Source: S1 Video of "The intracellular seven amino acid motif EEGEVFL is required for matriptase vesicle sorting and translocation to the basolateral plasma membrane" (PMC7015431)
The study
The authors ask which part of the short cytoplasmic tail of human matriptase, a transmembrane serine protease, directs it to its place in polarized epithelial cells. They express EGFP fusions, intact or mutated in the tail, in cultured cells.

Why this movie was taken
It shows the unmutated construct, for comparison with tail mutants filmed in other movies. MDCK (canine kidney epithelial) cells transiently express MTPN-EGFP: matriptase residues 1-149 (cytoplasmic tail, transmembrane domain, half of the SEA domain) joined to EGFP. Green is the fusion protein, the only marker shown; untransfected neighbours would be dark. The paper refers to EGFP at the cell periphery and in vesicles. Single panel, live laser scanning confocal at 37°C, 5% CO2. The printed clock runs from 0 to about 10 min; the caption's time stamps imply about 1.3 s per frame, though the file may repeat or drop frames. The caption singles out 02:51.570 to 03:44.460. Scale bar 10 µm.

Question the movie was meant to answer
Where is the fusion protein in living cells, and how do the structures carrying it behave over time?

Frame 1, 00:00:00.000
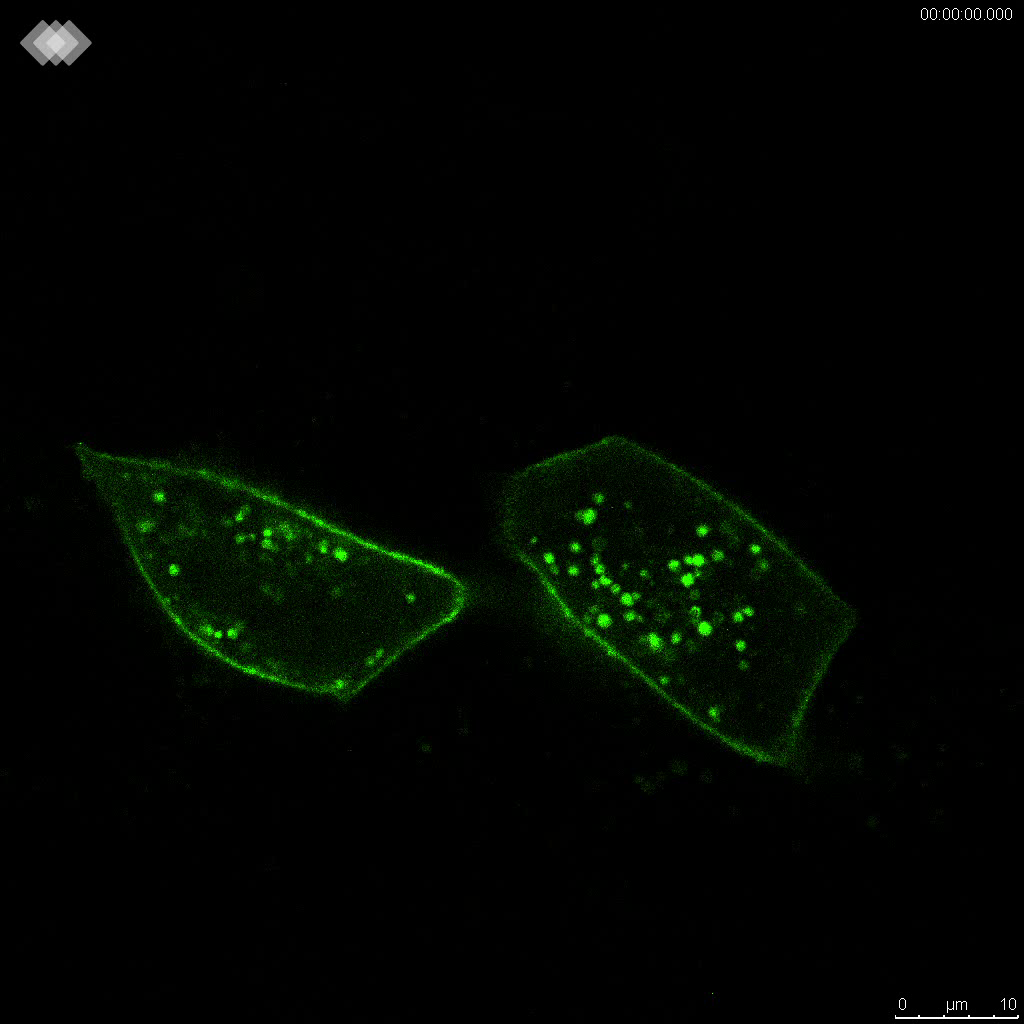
Two MDCK cells carry the matriptase tail fusion both at their surface and in many internal vesicles, so the protein is already spread across the membrane traffic system. Matriptase is a type II membrane protein: its short N-terminal tail faces the cytosol, where sorting adaptors can read it, and its SEA domain faces outward. Natural matriptase cuts itself after Gly149 in that domain [PMC5567652], so this construct nearly matches the membrane-anchored fragment. EGFP placed after residue 149 should sit outside the cell or inside the vesicle lumen, where acid would dim it (pKa about 6 [PMC6032295]). With the protease domain absent, the construct tests what the intact tail and its membrane anchor can direct.

MTPN-EGFP traces a thin, nearly continuous cell border, as expected for lateral plasma membrane in optical section, while the cytosol is almost dark. The left cell has nearly twice the border signal. Each cell holds roughly 50 distinct vesicles, about 0.5-1 µm wide. The right cell has most of the brightest ones, and at least one looks ring-like, suggesting a membrane-bound organelle. In the left cell they skirt a dim, nearly vesicle-free area toward the tip, probably the nucleus. Their size fits endosomes better than single small transport carriers, and their brightness argues against strongly acid lysosomes, but without a second marker they could be secretory. A still cannot show whether they are leaving or approaching the surface.

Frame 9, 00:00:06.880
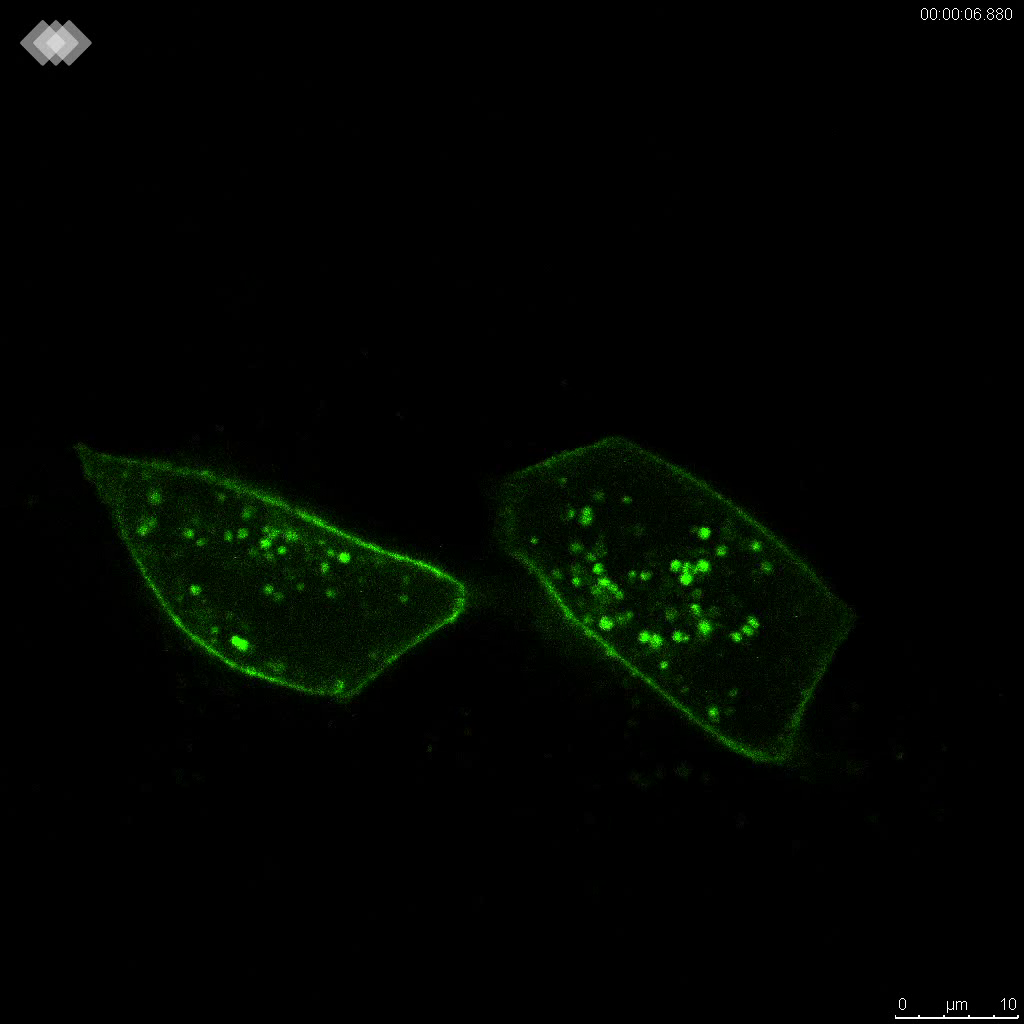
The left cell is shifting its MTPN-EGFP vesicles along its lower border within seconds, while the fusion protein at both cell borders stays put. A row of separate vesicles there draws together and ends as one brighter, two-lobed body, displaced along the border toward the lower corner and still about 3 µm inside it. That could be endosomes docking before fusion, but the lobes remain distinguishable, and vesicles overlapping in the optical section would look the same.

Nearby, a vesicle that appears to be the same one throughout moves about 2.2 µm, mostly in the second half of the interval. Its distance from the membrane only rises from about 3.4 to 3.9 µm, so it too travels alongside the membrane, round the dim, vesicle-free area, and not in from the surface. A slow start followed by a run suggests a motor engaging a microtubule, though this is a guess from few positions. In the right cell, many bright vesicles only jiggle by less than a micron, as if tethered or caged by the cytoskeleton. Others fade or appear, most simply by moving through the focal plane. No vesicle is clearly seen budding from or fusing with the surface, so none of this movement shows endocytosis.

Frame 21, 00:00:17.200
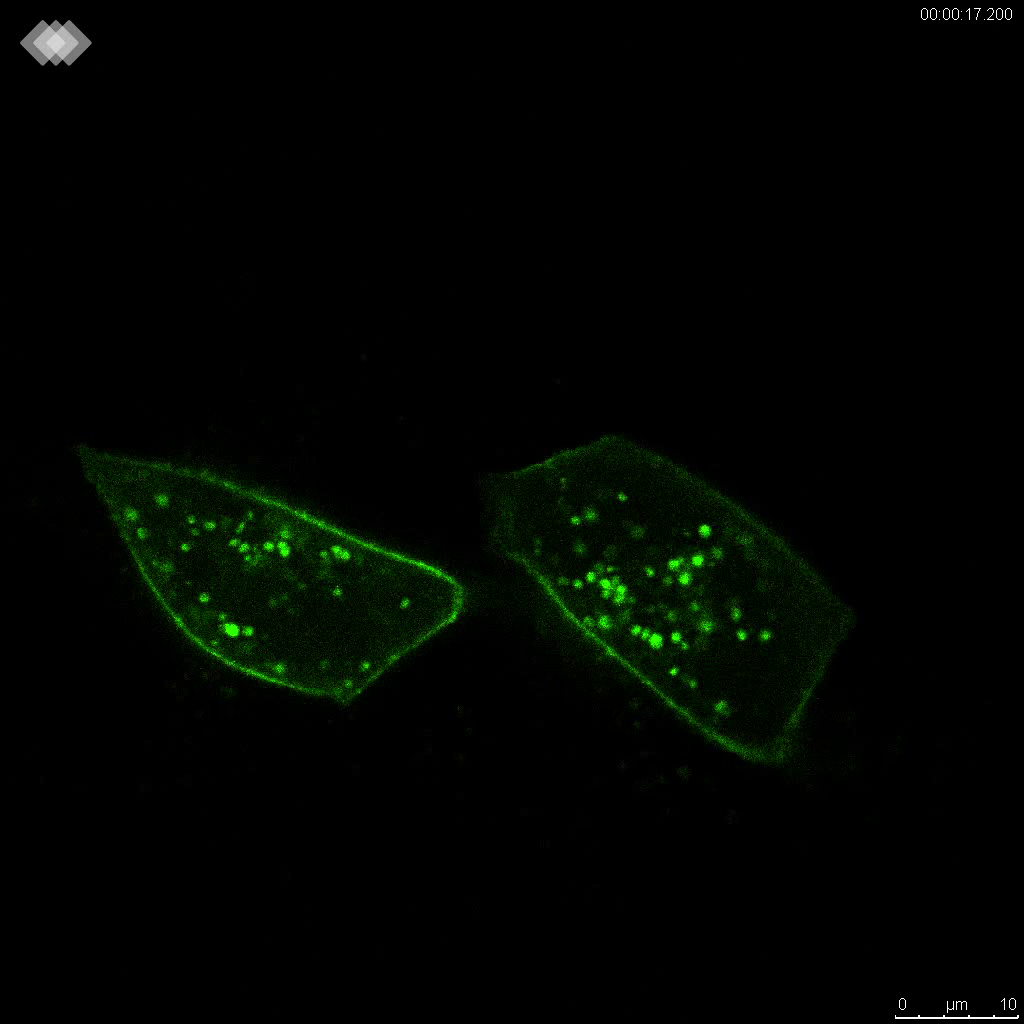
The left cell's MTPN-EGFP vesicles meet and part within seconds, without any clear fusion. The two-lobed body near its lower border loses its paired form after about 3 s. Separate vesicles then lie roughly 3 µm apart there, and by 17 s a bright body sits beside a dimmer, smaller one. The lobes were therefore probably touching or overlapping, which weakens the earlier suggestion of docking before fusion. The bright body could be a new merger, but vesicle identities are uncertain across these steps.

Mobility differs sharply within one cell: a vesicle near the tip facing the right cell brightens early, probably by entering focus, then holds its position to within a few tenths of a micron for about 8 s. Tethering would explain that, while its neighbours may be pulled by microtubule motors. In the right cell, the central cluster rearranges locally without dispersing. Both borders keep their MTPN-EGFP, with no visible delivery or uptake, so any exchange with the vesicles is too small or slow to show here.

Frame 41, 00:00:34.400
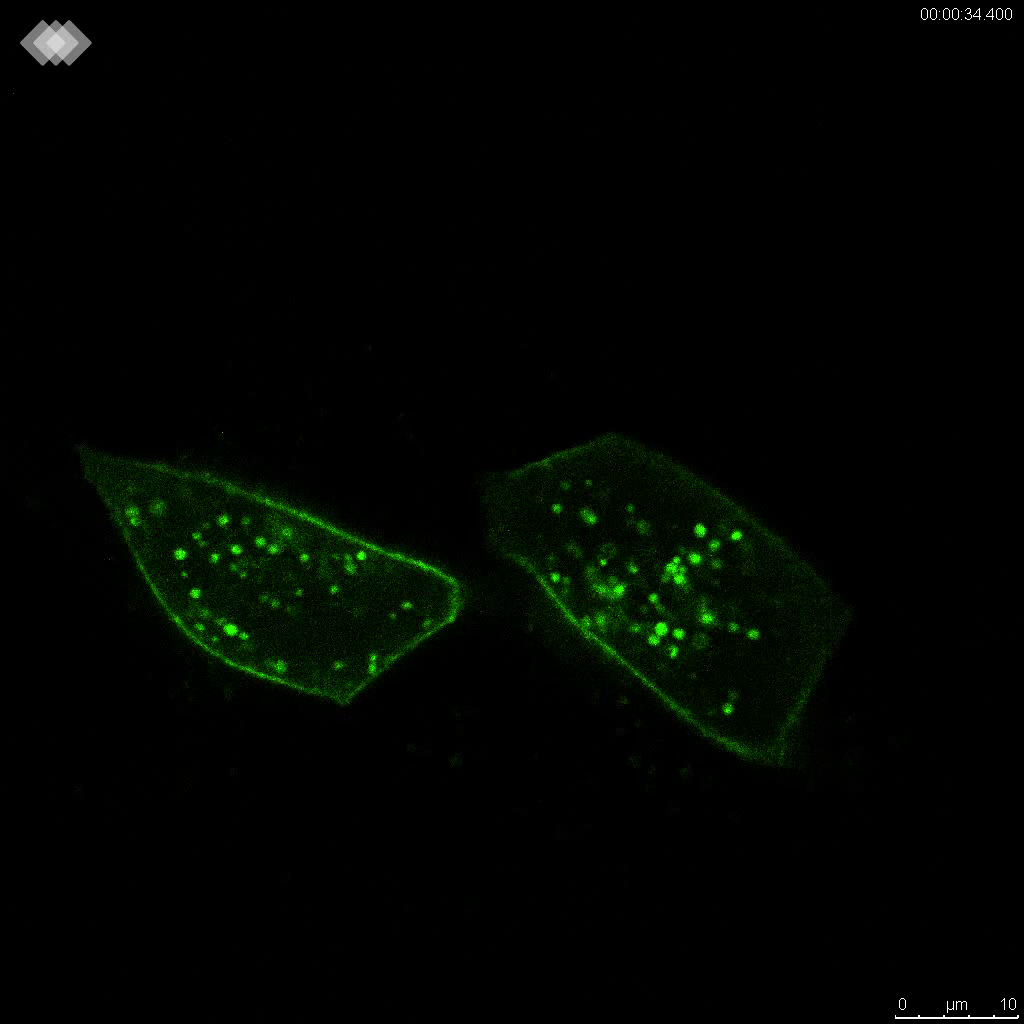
The cells keep reshuffling their MTPN-EGFP vesicles while the surface pool stays stable, so local vesicle movement is not visibly changing where most of the fusion protein sits. In the left cell, the tight group beneath the upper border loosens into more widely spaced vesicles. By contrast, the vesicle near the tip facing the right cell stays within about half a micron for the whole interval, strengthening the case for tethering or confinement. The bright body near the lower border also remains in place with a smaller companion close by, so long contact need not end in fusion.

Along the left cell's short lower edge, vesicles shift beside the membrane and finish as a small stack. They could be awaiting delivery, newly internalized or just passing, as none visibly joins or leaves the surface.

In the right cell, the cluster nearest the left cell becomes dimmer and hazier while vesicles deeper inside stay bright, most simply because some leave the focal plane.

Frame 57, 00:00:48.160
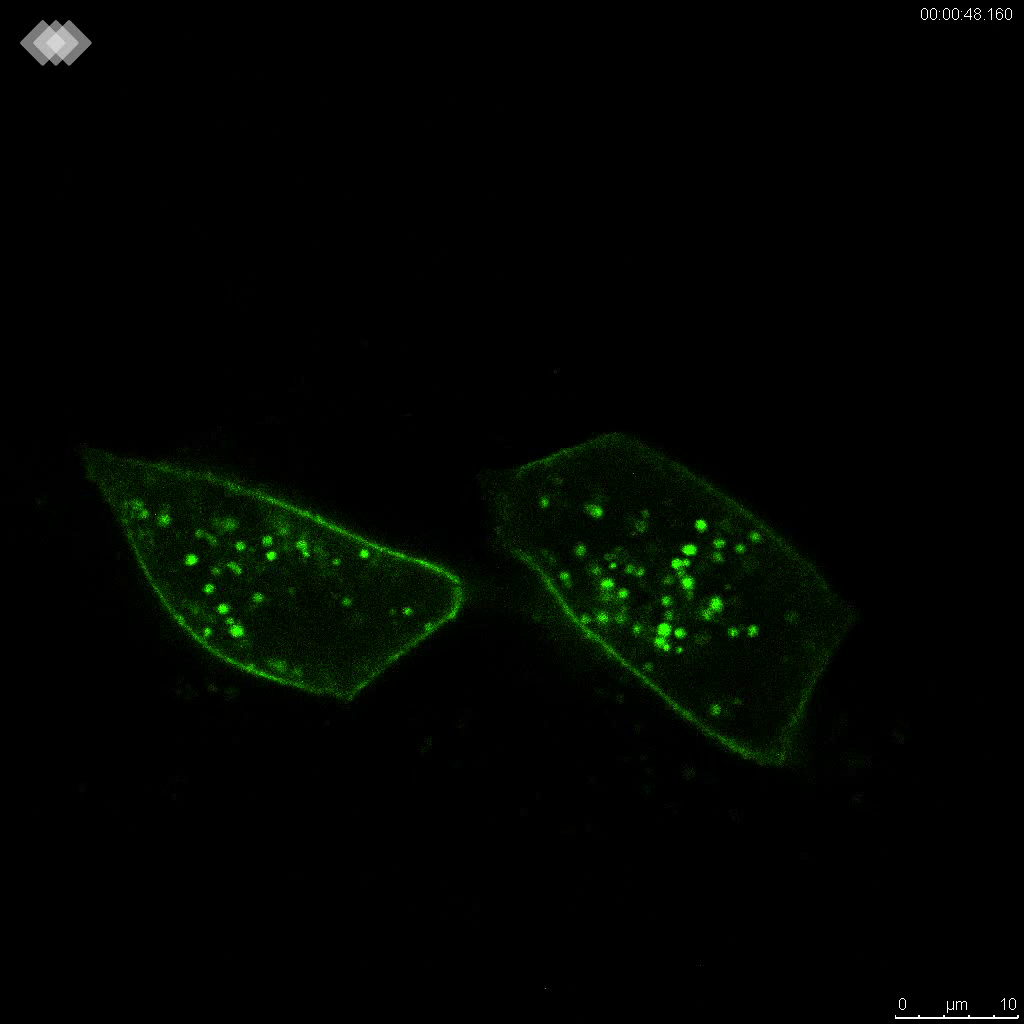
The left cell clears the vesicles along its short lower edge, but the movie cannot tell whether they delivered MTPN-EGFP to the surface. The small stack first spreads along the membrane toward the tip, then disappears between about 41 and 45 s. Fusion with the plasma membrane could do this, but so could movement out of the focal plane, and no local brightening of the border favours fusion. Another vesicle on the same edge, nearer the tip, stays against the membrane throughout, so contact alone does not lead promptly to fusion.

Confinement remains common: the tip vesicle and one beneath the upper border each stay within roughly half a micron, while vesicles around the bright lower body regroup into a loose chain beside it. In the right cell, the hazy cluster near the left cell resolves again into separate bright vesicles, which supports the earlier reading that vesicles were moving through focus rather than losing cargo.

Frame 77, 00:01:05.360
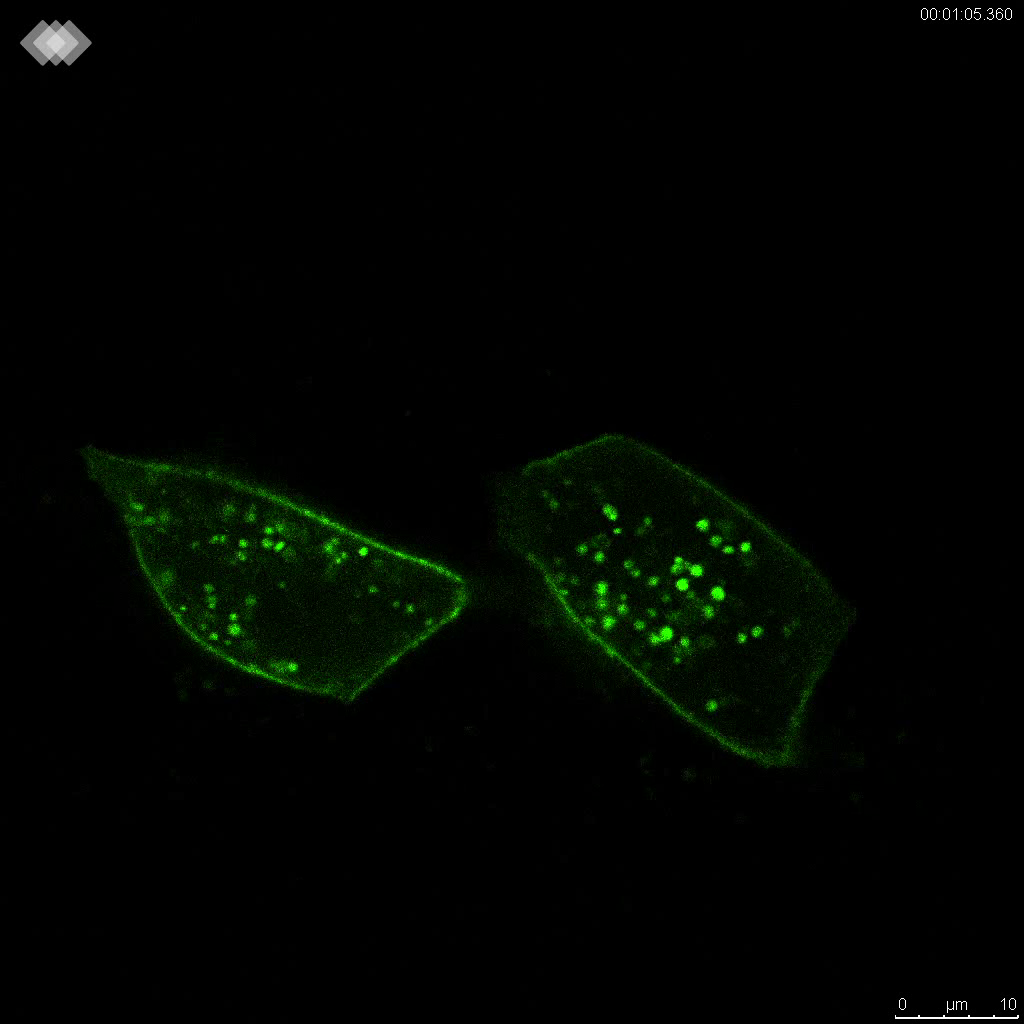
The right cell's MTPN-EGFP vesicles make short, separate shifts inside a cluster that otherwise holds together, which suggests transport acts on individual vesicles and not on the group. In its upper part, what looks like one bright vesicle stays put for about 14 s, then appears elongated about 1 µm away some 3 s later. A motor engaging after a pause, or a tether releasing, could explain this. Centrally, another seems to drift toward a nearly stationary neighbour without clearly fusing, and the isolated vesicle near the far lower end barely moves.

In the left cell, several larger bright vesicles give way to smaller, dimmer ones, probably through changes in focus, though fission is possible. A hazy pair near the lower border sharpens into a bright vesicle. The vesicles near the tip and under the upper border remain confined, now for well over 30 s. Both borders brighten by up to a tenth while the left interior dims slightly, more likely a small shift in focal depth than delivery of fusion protein.

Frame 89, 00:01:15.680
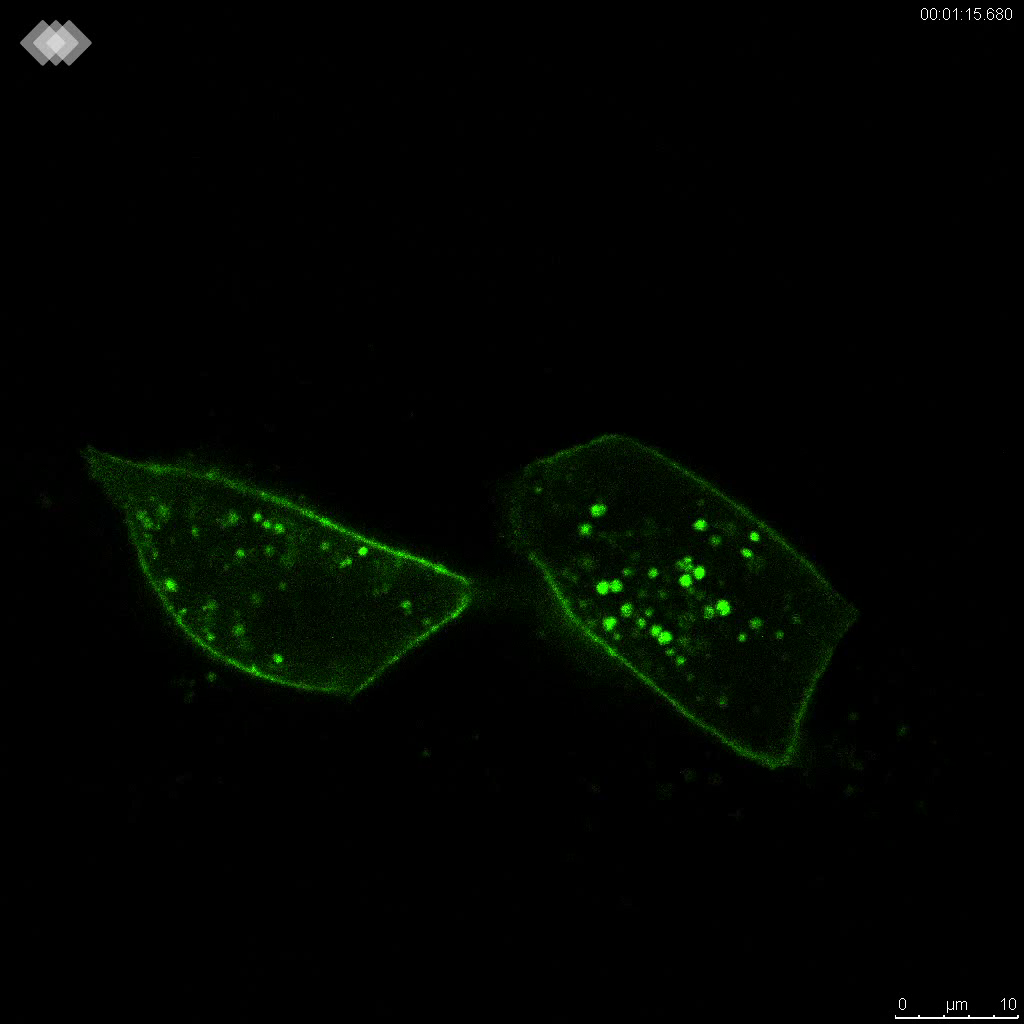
The cells keep bringing MTPN-EGFP vesicles into contact without clearly merging them, so meeting is common and fusion is rare or too subtle to see here. In the left cell, the confined vesicle under the upper border holds its place while a neighbour closes in, touches it for about 2 s, and then lies apart again. On the right cell's side facing its neighbour, a second bright vesicle comes alongside another and stays beside it for about 5 s, both still distinguishable. Endosomes can tether before fusing, but crowding or a shared microtubule would also explain such pairs.

Confinement can also end quickly. The right cell's isolated far lower vesicle stays nearly still for most of the interval, then appears at under half its brightness and slightly less than 1 µm away within 2 s, probably slipping out of focus. Near the left cell's lower border, the bright vesicle shifts roughly 1 µm, while another becomes bright further along that border, most simply by entering focus. Both borders brighten a little more as both interiors dim. Cells that do not touch changing together points to focal depth again, and no delivery or uptake is visible.

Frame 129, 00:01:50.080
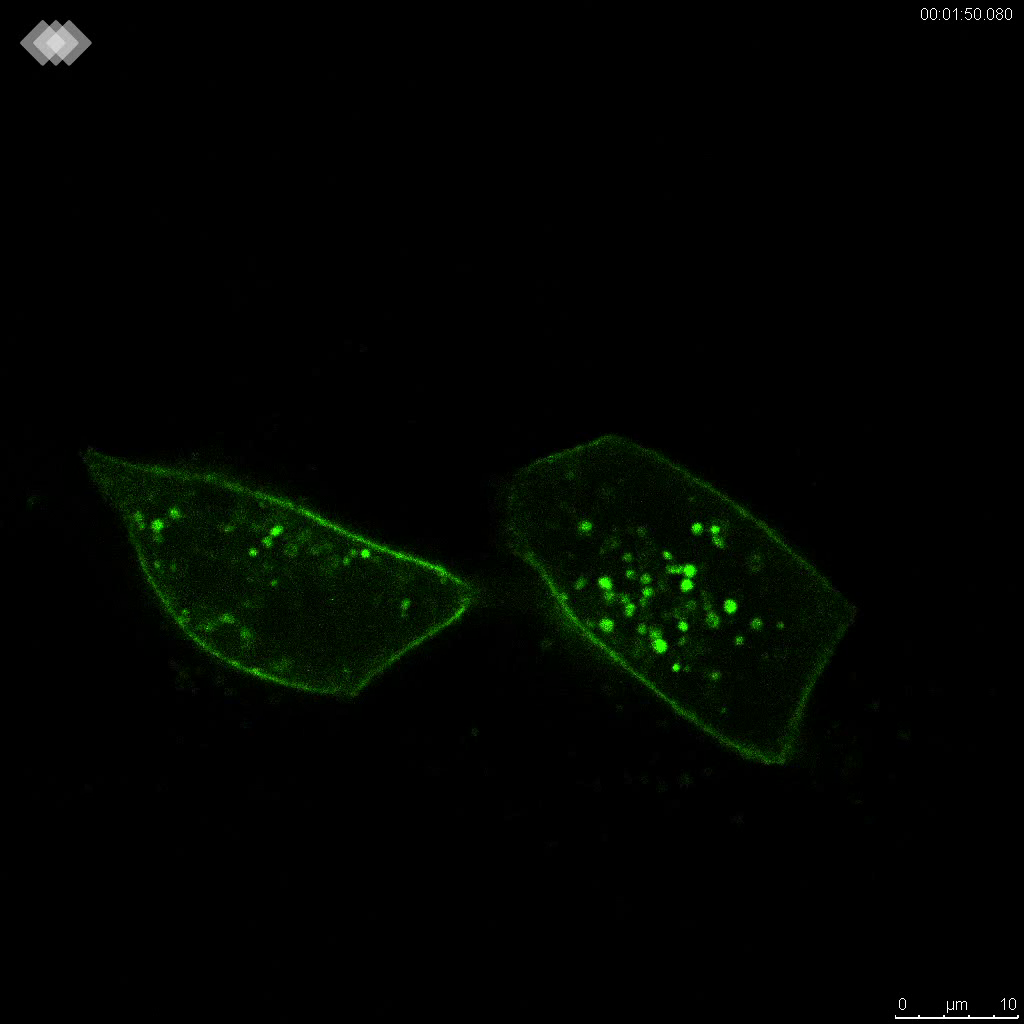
The left cell's MTPN-EGFP vesicles thin out and return while the borders do the opposite, which marks a change in focal depth and not in cargo. Distinct vesicles there fall from about 44 to 32 by 01:28, as both borders reach their brightest, then recover to about 40 by 01:50 as the borders dim. One bright vesicle near the lower border is gone by 01:26 and another blurs to haze at the end, while those at the tip and beneath the upper border remain confined.

The right cell holds several vesicles in lasting contact without clearly fusing them. A central pair keeps a spacing of about 1.2-1.5 µm for all 34 s, slowly pivoting. The pair that came together on the side facing the left cell swings from side by side to stacked, ending as a bright vesicle with a dimmer companion. Such persistence makes chance crossing less likely; tethering factors or shared cytoskeletal caging could explain it. A dim, ring-like body near the upper right border suggests fusion protein in a membrane around an unlabelled lumen, though defocus could mimic that.

Near the same border, a vesicle stays within about 1 µm for nearly 28 s, then disappears in under 4 s. No local surface brightening accompanies it, so loss of focus is as likely as delivery.

